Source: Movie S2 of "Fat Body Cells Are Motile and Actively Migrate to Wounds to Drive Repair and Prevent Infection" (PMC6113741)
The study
The authors use a laser to make small epithelial wounds in the ventral thorax of living Drosophila pupae (about 16-18 h after puparium formation), and film what fat body cells, the fly equivalent of vertebrate adipocytes, do during healing.

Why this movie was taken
It is the basic description of fat body cells after wounding. Four time-lapse clips follow one another, with at least one title card: a detailed example, then a small (30-60 µm), a medium (60-90 µm) and a large (90-120 µm) wound. Genotype c564-Gal4+UAS-GFP+Ubq>Histone-RFP: fat body cells are green (GFP) and nuclei red. Bright, condensed red nuclei mark damaged epithelial cells; dimmer ones mark healthy epithelium. Histone-RFP is not strictly epithelial and also labels other tissues. Left: confocal projection. Right: Z-plane (side) view. A dotted circle marks the wound. Clock at top right in hours:minutes:seconds, separate for each clip as far as can be judged. Scale bars 20 µm.

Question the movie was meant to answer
What, if anything, do fat body cells do after an epithelial wound, and does it depend on wound size?

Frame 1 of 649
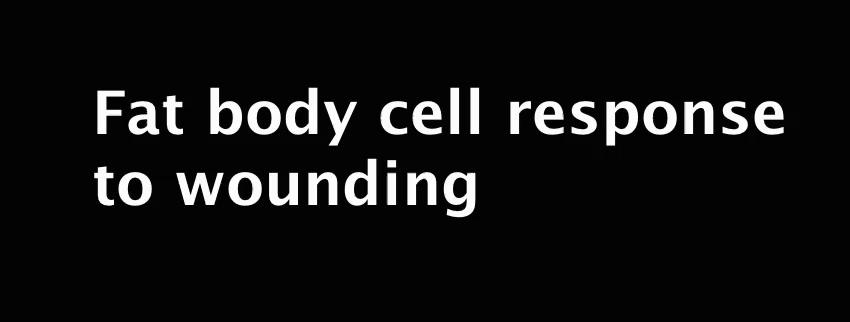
A pupal fly's fat body cells are large, lipid-filled cells, the counterpart of our adipocytes. In the larva they form cohesive sheets; during metamorphosis the tissue is remodelled and, by about 16-18 hours after puparium formation, many cells are known to be separate and suspended in the hemolymph beneath the epithelium. They store fat, glycogen and protein to fuel adult development, and they secrete antimicrobial peptides and other humoral factors. In the ventral thorax they share that fluid with hemocytes, the macrophage-like cells that in other work crawl to wounds and engulf debris, while the epithelium closes the gap by actin-driven contraction and crawling at its edge.

The laser will kill a patch of epithelium and open the barrier. The question is whether fat body cells stay passive, are carried by hemolymph flow, or move to the wound themselves, and whether wound size matters. GFP driven by c564-Gal4 will report fat body cell position and shape, though that driver can also be active in hemocytes; Histone-RFP will separate condensed nuclei of damaged epithelium from healthy ones. The side view should show whether a cell reaches the wound's depth.

This frame is only the title card, so no tissue state can be read yet.

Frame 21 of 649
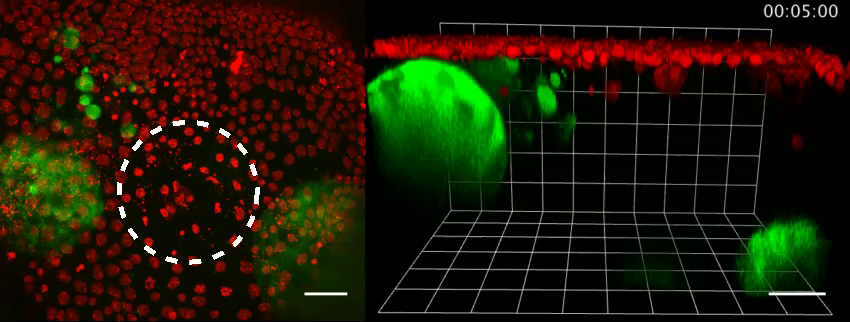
Laser damage has killed or injured a patch of epithelium roughly 65 µm across. Inside the circle the Histone-RFP nuclei are sparse, condensed and bright, with small fragments among them, while the surrounding sheet keeps its dense, dimmer, healthy nuclei.

At 5 minutes no fat body cell covers the wound. Two huge GFP-positive cells flank it: one, about 50 µm wide, lies just beneath intact epithelium, and the other sits tens of micrometres deeper in the hemolymph space. Both are rounded, as expected of separate, suspended cells. Dark pockets in the nearer one are probably lipid droplets that exclude cytosolic GFP; its underside fades probably because light is lost through such a thick cell, so its true depth is unclear.

The much smaller GFP-positive cells under the epithelium are probably hemocytes in which c564 is also active. With only one time point, direction cannot be judged; this is the starting arrangement against which drift or directed travel can be tested.

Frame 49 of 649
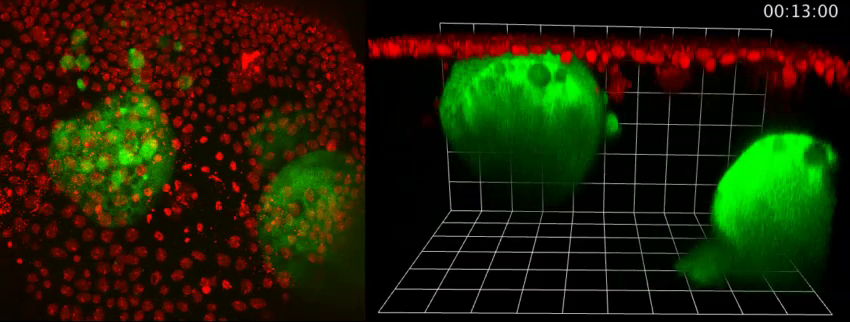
Both large fat body cells are now on the move, and they come from different sides of the wound. Over 8 minutes the nearer cell shifts roughly 30-35 µm, about 4 µm/min, along an oblique path that brings its front over the wound margin. It is now much closer to the centre but still short of it, and it stays just under the epithelium. The deeper cell mostly rises, by roughly 30 µm, with little sideways travel. A dimmer GFP-positive body beside it is probably a third, deeper cell.

A uniform current would not easily carry one cell sideways and lift the other, but fluid drawn toward a leaking wound could. Active motility is the alternative. Both cells stay rounded without visible lamellipodia, and the rising one has no apparent surface to crawl on, so self-propulsion would probably need cortical actomyosin contractions, which these markers cannot show.

Condensed nuclei remain in the wound.

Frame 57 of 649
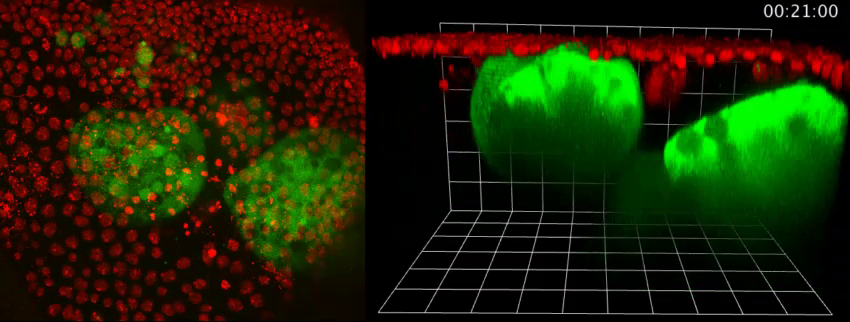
The fat body cells keep converging on the wound from opposite sides, and the deeper one now clearly changes shape. The nearer cell advances steadily, its front gaining roughly 15 µm in 8 minutes until it overlies the field of condensed nuclei, with its upper surface pressed against the epithelium.

The deeper cell mostly rises at first, then in the last 4 minutes extends a blunt, tapering front about 15 µm toward the wound, with probable lipid droplets inside. That weakens my earlier picture of cells that simply stay rounded. Cortical actomyosin pushing cytoplasm forward could do this, but so could squeezing by neighbours. The dim body beside it also rises and spreads, supporting a third fat body cell.

Surrounding epithelial nuclei and most small GFP-positive cells barely move, so specimen drift is unlikely. Flow is not excluded, because small cells may be anchored, and an RFP-bright clump beneath the epithelium also seems to shift toward the wound.

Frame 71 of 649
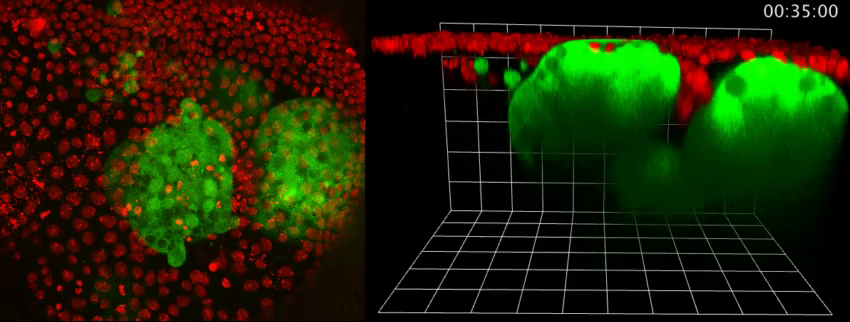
The nearer fat body cell has arrived and is settling into the wound. Its front gains about another 10 µm by 25 minutes, then nearly halts while its rear keeps catching up, as if it has docked. Its dome flattens against the wounded sheet, level with the nuclei, and blunt lobes push from its margin. These could be blebs or edges beginning to anchor to epithelium; without an actin marker I cannot tell. A cell this size could plug the gap, but a seal is not yet shown.

The second fat body cell loses its tapered front, briefly carries a small knob, then rounds up and rises to the epithelium by about 29 minutes. Its wound-facing edge withdraws roughly 10 µm, so the extension I described earlier was transient; the first cell may be blocking it. The RFP-bright nuclei become squeezed between the two.

Stopping at the wound suggests local adhesion or confinement; simple drift would more likely carry the cell past, though outflow could also hold it there.

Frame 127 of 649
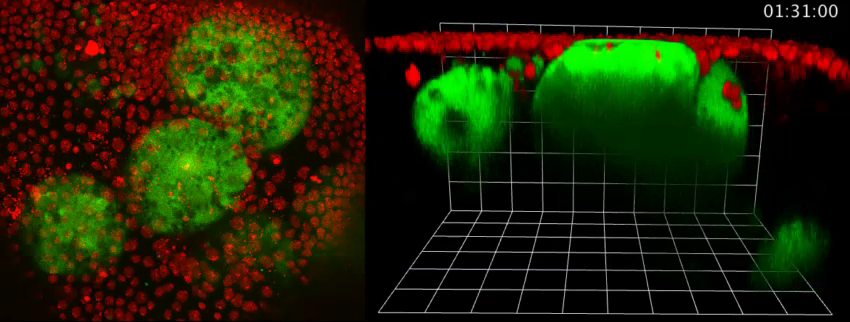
The first fat body cell settles into the wound and then holds it as a stable plug while the others keep moving. Its centre shifts about 10 µm more by 53 minutes, mainly because its rear draws in, and then stays within a few micrometres until 91 minutes. Its marginal lobes are gone by about 53 minutes, leaving a smooth outline, and its flattened top stays level with the epithelial nuclei, filling the gap. Fewer bright condensed nuclei remain over it, so debris is probably being cleared, by this cell or by hemocytes, but uptake is not shown.

The second cell presses against the first by 45 minutes, then slides around it and away along the epithelium, roughly 50 µm by 91 minutes. This fits an occupied wound, though not proof of it. Another fat body cell enters by 53 minutes and wanders, ending near the wound but below the epithelium.

Neighbours moving while one cell stays put strengthens the case for local adhesion, probably to epithelium at the wound edge, over general stillness of the hemolymph. Outflow suction remains possible.

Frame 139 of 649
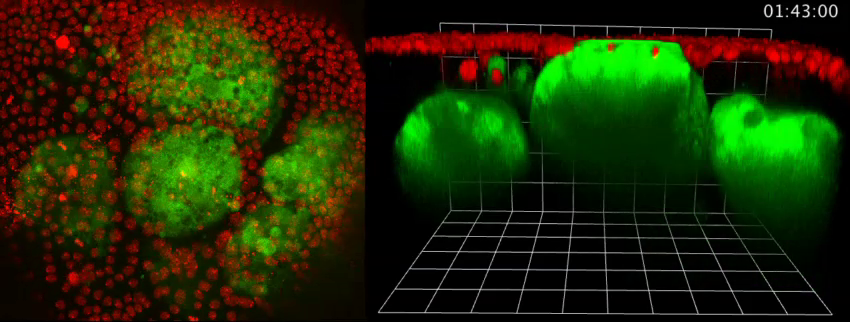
The docked fat body cell still holds the wound while another fat body cell surges up from deep in the hemolymph. The docked cell barely shifts, and its top stays flat among the epithelial nuclei. The newcomer climbs roughly 40-50 µm in about 10 minutes, close to the pace of the first cell's approach. It then stops rising just below the epithelium, and a blunt, droplet-containing lobe appears toward the docked cell; this could also be an adjoining cell, since another GFP-positive body rises nearby.

At the same time the fat body cell on the opposite side sinks away from the epithelium, and the second cell slides another 15 µm or so around the docked one. Such divergent paths argue against simple suction into the wound, which has been covered for over an hour, and probably reflect individual motility. Circulating hemolymph or crowding could still contribute, and a late arrival need not be answering the wound.

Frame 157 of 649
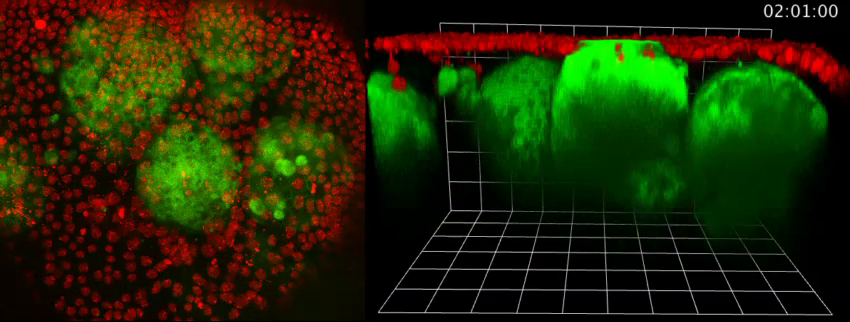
The neighbouring fat body cells circulate around the docked cell like a procession, and the docked cell stays put. The second cell slides roughly 35-40 µm further around it. What I took for one newcomer with a lobe proves to be two adjoining cells: one moves into the place the second cell left, and the other comes up beside the wound, carrying bright GFP-rich globules that may be inclusions or attached hemocytes. The cell that had been sinking rises again and moves outward to the edge of the field, where part of it is still in view just below the epithelium at 2:01.

Their shared sense of travel weakens my claim that divergent paths point to individual motility. Cells pushing one another, hemolymph circulation or migration along the epithelium could all produce it. Small GFP-positive cells nearby stay largely in place, perhaps anchored.

Holding position amid this traffic strengthens the case that the docked cell is attached. Its girth and flat top narrow by roughly 15-25%, probably as the epithelium closes in around it, though rounding up of the cell itself would look similar.

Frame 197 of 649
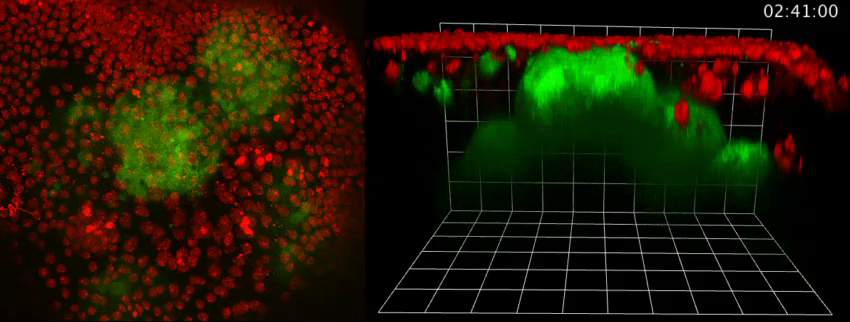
The wound plug is letting go, probably because the epithelium has closed around its apex. The docked fat body cell's top is still level with the nuclei at 2:21 but already narrowing steadily: from roughly 25 µm across at 2:01 it falls to about 15 µm by 2:21 and to a peg of about 5 µm by 2:25-2:33, and at 2:41 the cell lies below an apparently continuous nuclear layer. Its body widens again while its apex narrows, which favours my earlier guess of epithelial closure over the cell simply rounding up. A few tiny GFP specks are left within the nuclear layer, perhaps scraps of the plug pinched off as it withdrew.

From about 2:11-2:17, when the apex has already lost much of its width, the cell also moves off sideways, roughly 15-20 µm by 2:41, and its outline becomes lobed again. Staying put for some two hours and moving only once its apex has shrunk argues for attachment at the wound, although the gap may simply have gripped it. Active departure or a push from the neighbour pressed against it are both possible.

The globule-carrying cell sinks deeper, so not every neighbour stays at the wound. Clumps of RFP-bright nuclei lie below the epithelium at 2:41, probably hemocytes or freed debris.

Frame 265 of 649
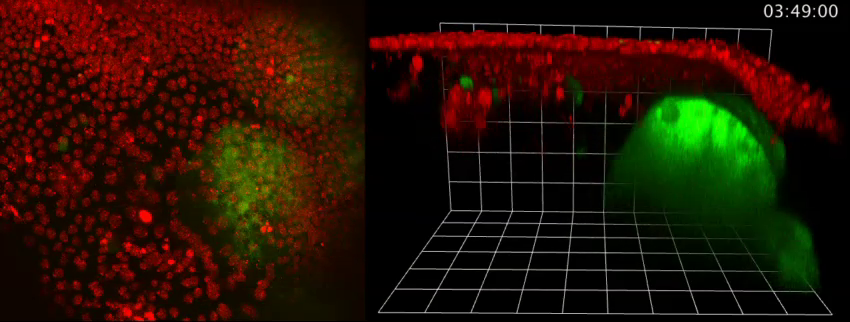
The fat body cells come off the epithelium and drop back into the hemolymph, so the wound site loses its plug. The probable former plug, now fully beneath a continuous nuclear layer, lingers against its underside until about 3:15, shifting and changing outline. Meanwhile another fat body cell rises beneath the site beside it. By 3:25 both lie clear of the sheet, and by 3:37 they are deeper and dim. At 3:49 one large, rounded, droplet-containing cell lies roughly 15 µm below the epithelium, centred about 30 µm to the side of the former wound centre, so it still sits under the old wound edge without touching it. It may be the neighbour rather than the plug, since the probable plug seems to drift off toward another side; with overlapping cells this identity is uncertain.

Release thus looks stepwise: the apex came free first, then contact was lost. This supports adhesion, or gripping by the gap, that ends once the wound closes. Active departure is plausible, but neighbours still travel past, so pushing or hemolymph flow could contribute.

GFP specks a micrometre or two across persist in the nuclear layer over the site, long after the cells have dropped away. RFP-bright clumps remain below the sheet, so cleanup may be incomplete.

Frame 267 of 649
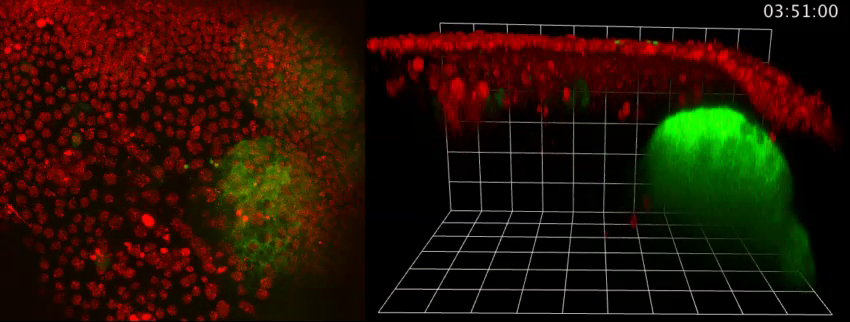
The large fat body cell keeps travelling away from the healed wound. In 2 minutes it moves nearly another 10 µm sideways and sinks only a micrometre or so, leaving a fluid-filled gap between it and the epithelium. That is about as fast as the first cell's approach, so the cells can probably still move quickly after repair, with no visible contact with the epithelium over its top.

The cell stays a smooth dome without lamellipodia. The big GFP-excluding droplet or vacuole on its wound-facing shoulder drops out of the side view and smaller pockets appear on the opposite flank, but the cell also moves across that section, so this may show a different slice rather than churning cytoplasm. In other work, pupal fat body cells swim through hemolymph at about 3 µm/min even without a wound, driven by contractile actomyosin waves at the cell rear (PMC12148041); this departure could be such swimming, though passive transport cannot be excluded here.

The nuclear layer stays continuous, and RFP-bright nuclei remain beneath it, probably hemocytes or uncleared debris.

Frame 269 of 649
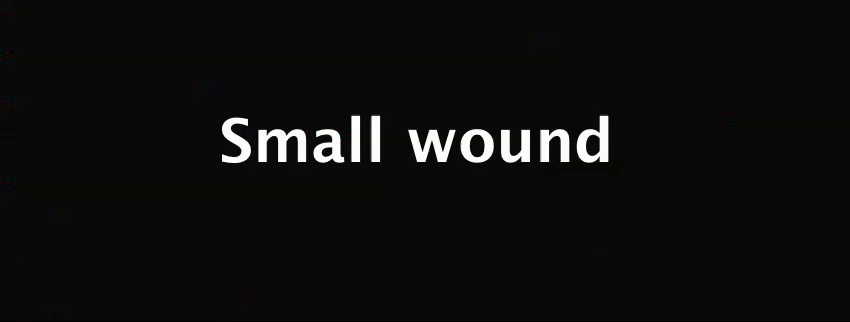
The first clip ends here with the fat body cells off the healed epithelium, and this card opens a new wound, so no cell can be followed across the cut and the tissue state cannot yet be read.

The detailed example, roughly 65 µm across, fell in the medium class; a small wound is 30-60 µm. A fat body cell about 50 µm wide could cover such a gap alone, so one cell might be enough, or none if the epithelium closes first. A smaller hole should also release a weaker damage signal and leak less hemolymph, so both directed motility and outflow predict a weaker or shorter response, and size alone will not separate them. More telling would be a cell that travels from a distance, stops at the wound while its neighbours keep moving, and leaves only as the epithelium closes. Repeating that sequence would make chance arrival in the first clip less likely.

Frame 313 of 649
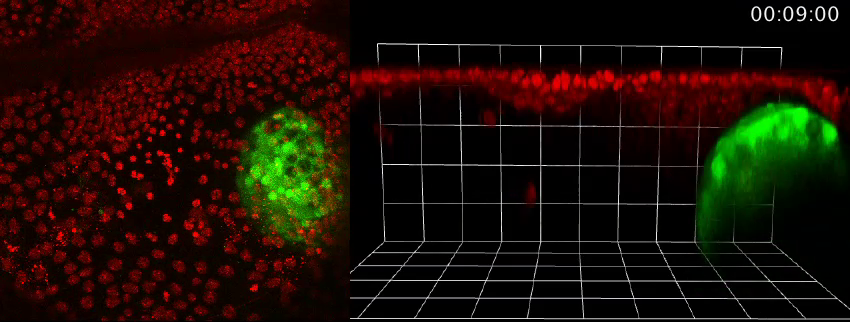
In this wound, labelled small, a fat body cell starts moving early, but so far it mostly rises toward the epithelium rather than crossing to the wound. The wound is about 60 by 69 µm, hardly smaller than the first clip's, so the two are close to repeats and say little about size. Between 5 and 9 minutes the cell's dome climbs roughly 25 µm from deep in the hemolymph, about 6 µm/min, to just below the sheet. Its body shifts some 10-15 µm to come level with the wound centre, yet its wound-facing edge advances only a few micrometres and stays outside the margin. Its GFP brightens probably because it is nearer the objective.

Condensed nuclei still mark the damaged epithelium, which remains uncovered. The smooth, rounded cell shows no lamellipodia or surface to climb, so cortical contraction could drive it, as could hemolymph movement. An RFP-positive nucleus deep in the fluid drifts only about 5 µm and does not rise, weakly arguing against a broad upward current. The pace is no weaker than in the first clip, but attraction to the wound needs the sideways approach.

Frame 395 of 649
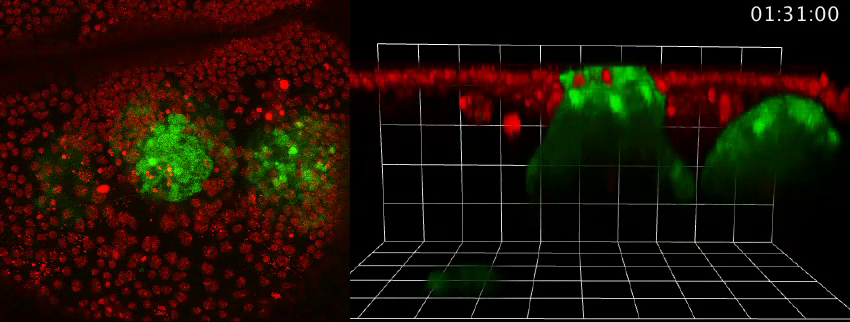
This fat body cell makes the sideways approach that was still missing, then docks in the wound and plugs it. By 23 minutes it has crossed roughly 50 µm, about 4 µm/min as in the first clip, and it halts over the condensed nuclei. Its top is flat and level with the epithelium by 37 minutes. Repeating travel then arrest makes chance arrival less likely, and one cell suffices here.

Blunt lobes persist around its margin from 37 to 77 minutes, favouring spreading or anchoring at the wound edge over fleeting blebs. Other fat body cells gather nearby, but none displaces it.

Its top then shrinks from nearly 40 µm to about 20 µm across between 77 and 91 minutes, most of it in the first 8 minutes, and the outline smooths while the body stays broad underneath. The closing epithelium is probably squeezing it out, though so quick a loss could also include the cell retracting its own lobes. Fewer condensed nuclei remain over it, and RFP-bright material lies along its margin at 65-77 minutes, so debris may be pushed outward, perhaps to hemocytes; uptake is not shown.

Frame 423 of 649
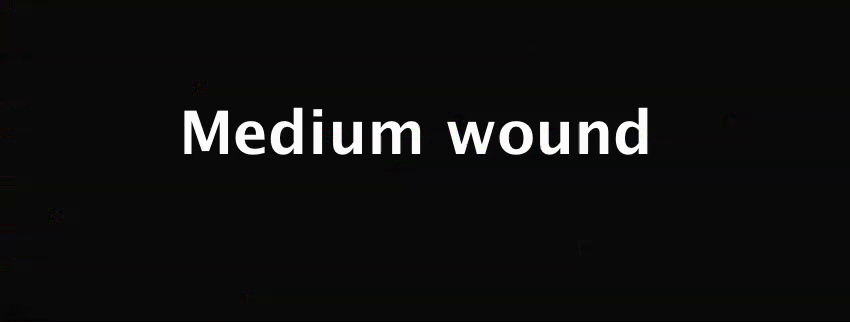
The fat body cell is being narrowed out of the small wound and is close to release when the clip ends. Its top, level with the epithelial nuclei, shrinks from about 20 µm at 91 minutes to roughly 15 µm at 107 and about 5 µm at 111-115 minutes, and only traces of GFP remain at that level at 117 minutes. The body stays broad below, joined to the site by a short neck, which favours epithelial closure. The edge turns angular and lobed again, so the smoothing I noted did not last; the lobes are probably contacts with the wound margin that are remodelled as it closes. Full detachment is not seen here.

Its body leans aside, then broadens to the opposite flank, where the globule-bearing bulge could be another cell. Meanwhile a neighbouring fat body cell rises to the epithelium, slides past and sinks by the end, and another rises nearby. The plug holds amid this traffic, as in the first clip, supporting local anchoring or gripping.

The card opens a medium wound, where a gap wider than one cell could test whether several share the job.

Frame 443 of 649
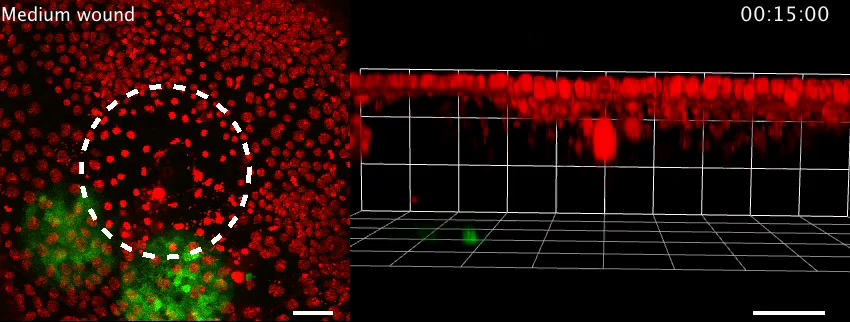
At 15 minutes this medium wound is still uncovered, and two fat body cells lie side by side at one edge. The wound is about 85 µm across, wider than the first clip's 65 µm. Each cell is roughly 45-55 µm wide, so neither alone should fill it unless it spreads or the epithelium first narrows the gap. One already overlaps the margin slightly; the other lies just outside.

Intact nuclei overlie both cells, and their GFP is hazy. The side view holds only a faint GFP trace some 40 µm down, so both are probably still deep, though the view may simply miss most of them. Whether they have travelled here or sat nearby by chance cannot be read from one time point.

Inside the wound, damaged epithelial nuclei are condensed and scattered among fragments. A large RFP-bright body hangs about 15 µm beneath the sheet, probably a debris clump or a debris-laden hemocyte.

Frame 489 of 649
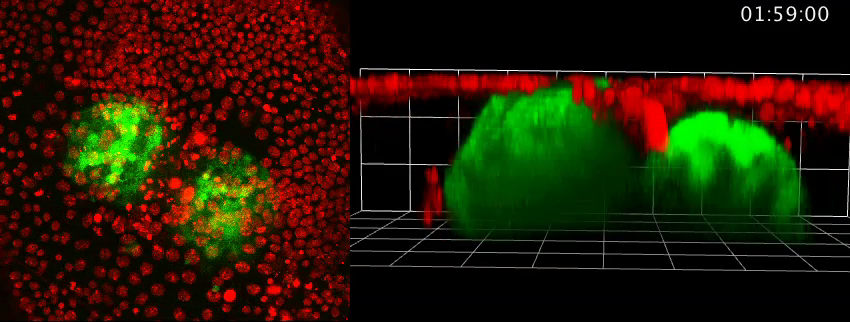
Two fat body cells now share this wound, but they have not sealed it. By 23 minutes the first has moved roughly 25 µm along the wound's flank and lies just under the epithelium, its GFP now sharp and bright, so it has probably risen too; how far is unclear, because it also enters the side section during that step. It then moves roughly 20 µm inward by 55 minutes and slows, with its top already touching nuclear level from about 31 minutes. By 87 minutes its contact is a small, irregular peak and its outline is angular, consistent with partial anchoring.

The second cell slides along the margin, then turns inward between 87 and 119 minutes. By 1:43-1:51 its dome rises to touch the underside of the nuclear layer. By 1:59 it appears a few micrometres lower, perhaps only because the section cuts it off centre. It is near the wound rather than clearly plugging it.

RFP-bright bodies, probably debris or debris-laden hemocytes, gather between the two, perhaps holding them apart. Convergence after such different paths fits recruitment better than a uniform current, though crowding or wound outflow could contribute.

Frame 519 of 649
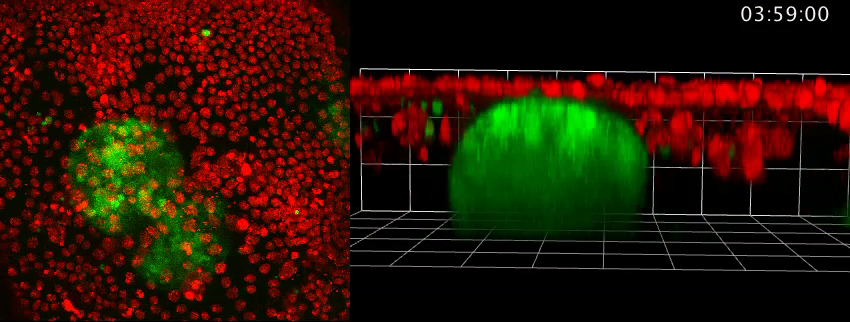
The epithelium has probably largely closed over this wound, and both fat body cells are losing their hold on it. The second cell meets the underside of the nuclear layer again at 2:15-2:23, but only briefly. It then slides about 25 µm along the first cell by 3:03 and dims by 3:35, probably because it sinks. A GFP-positive cell, probably the same one, brightens again a little further along by 3:43-3:51, so it has not gone for good, and a further fat body cell appears at the edge of the field.

The first cell loses its angular outline and small peak between 2:15 and 3:03, becoming a smooth dome just below the nuclei. It holds roughly the same place until 3:35, then shifts about 15 µm by 3:59, still just under the sheet. Healthy-looking nuclei now overlie it. As in the detailed example, contact with the wound seems to go before position does, which fits anchoring that ends with closure; a push or flow could still cause the final shift.

RFP-bright bodies with specks of GFP cluster beneath the sheet, probably debris-laden hemocytes, so cleanup apparently outlasts plugging.

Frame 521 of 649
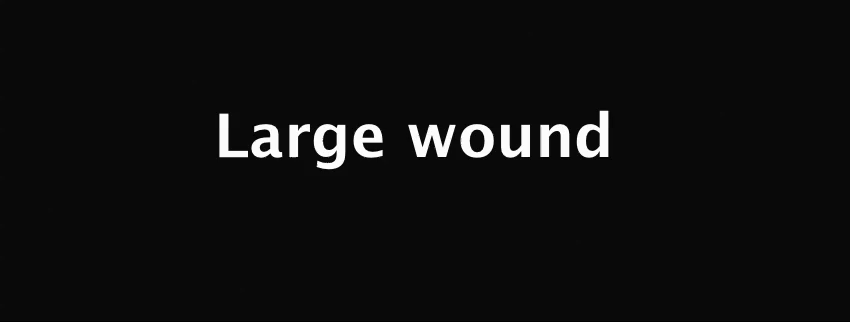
The medium-wound clip ends with one fat body cell still just beneath an apparently continuous epithelium and another, dimmer and probably deeper, beside it. Their full departure was therefore not seen. The card opens a new wound, so no cell carries over and no tissue state can be read yet.

A gap of 90-120 µm has several times the area of one fat body cell about 50 µm wide, so three or more would be needed to cover it unless the epithelium narrows it first. One cell served the small wound and two shared the medium one, but one example of each is thin evidence for scaling. Cell number alone will not separate recruitment from flow, since a bigger hole should both signal and leak more.

The better test is arrest: a gap wider than the cell cannot grip it, so a cell that holds still at the margin while others move would favour adhesion.

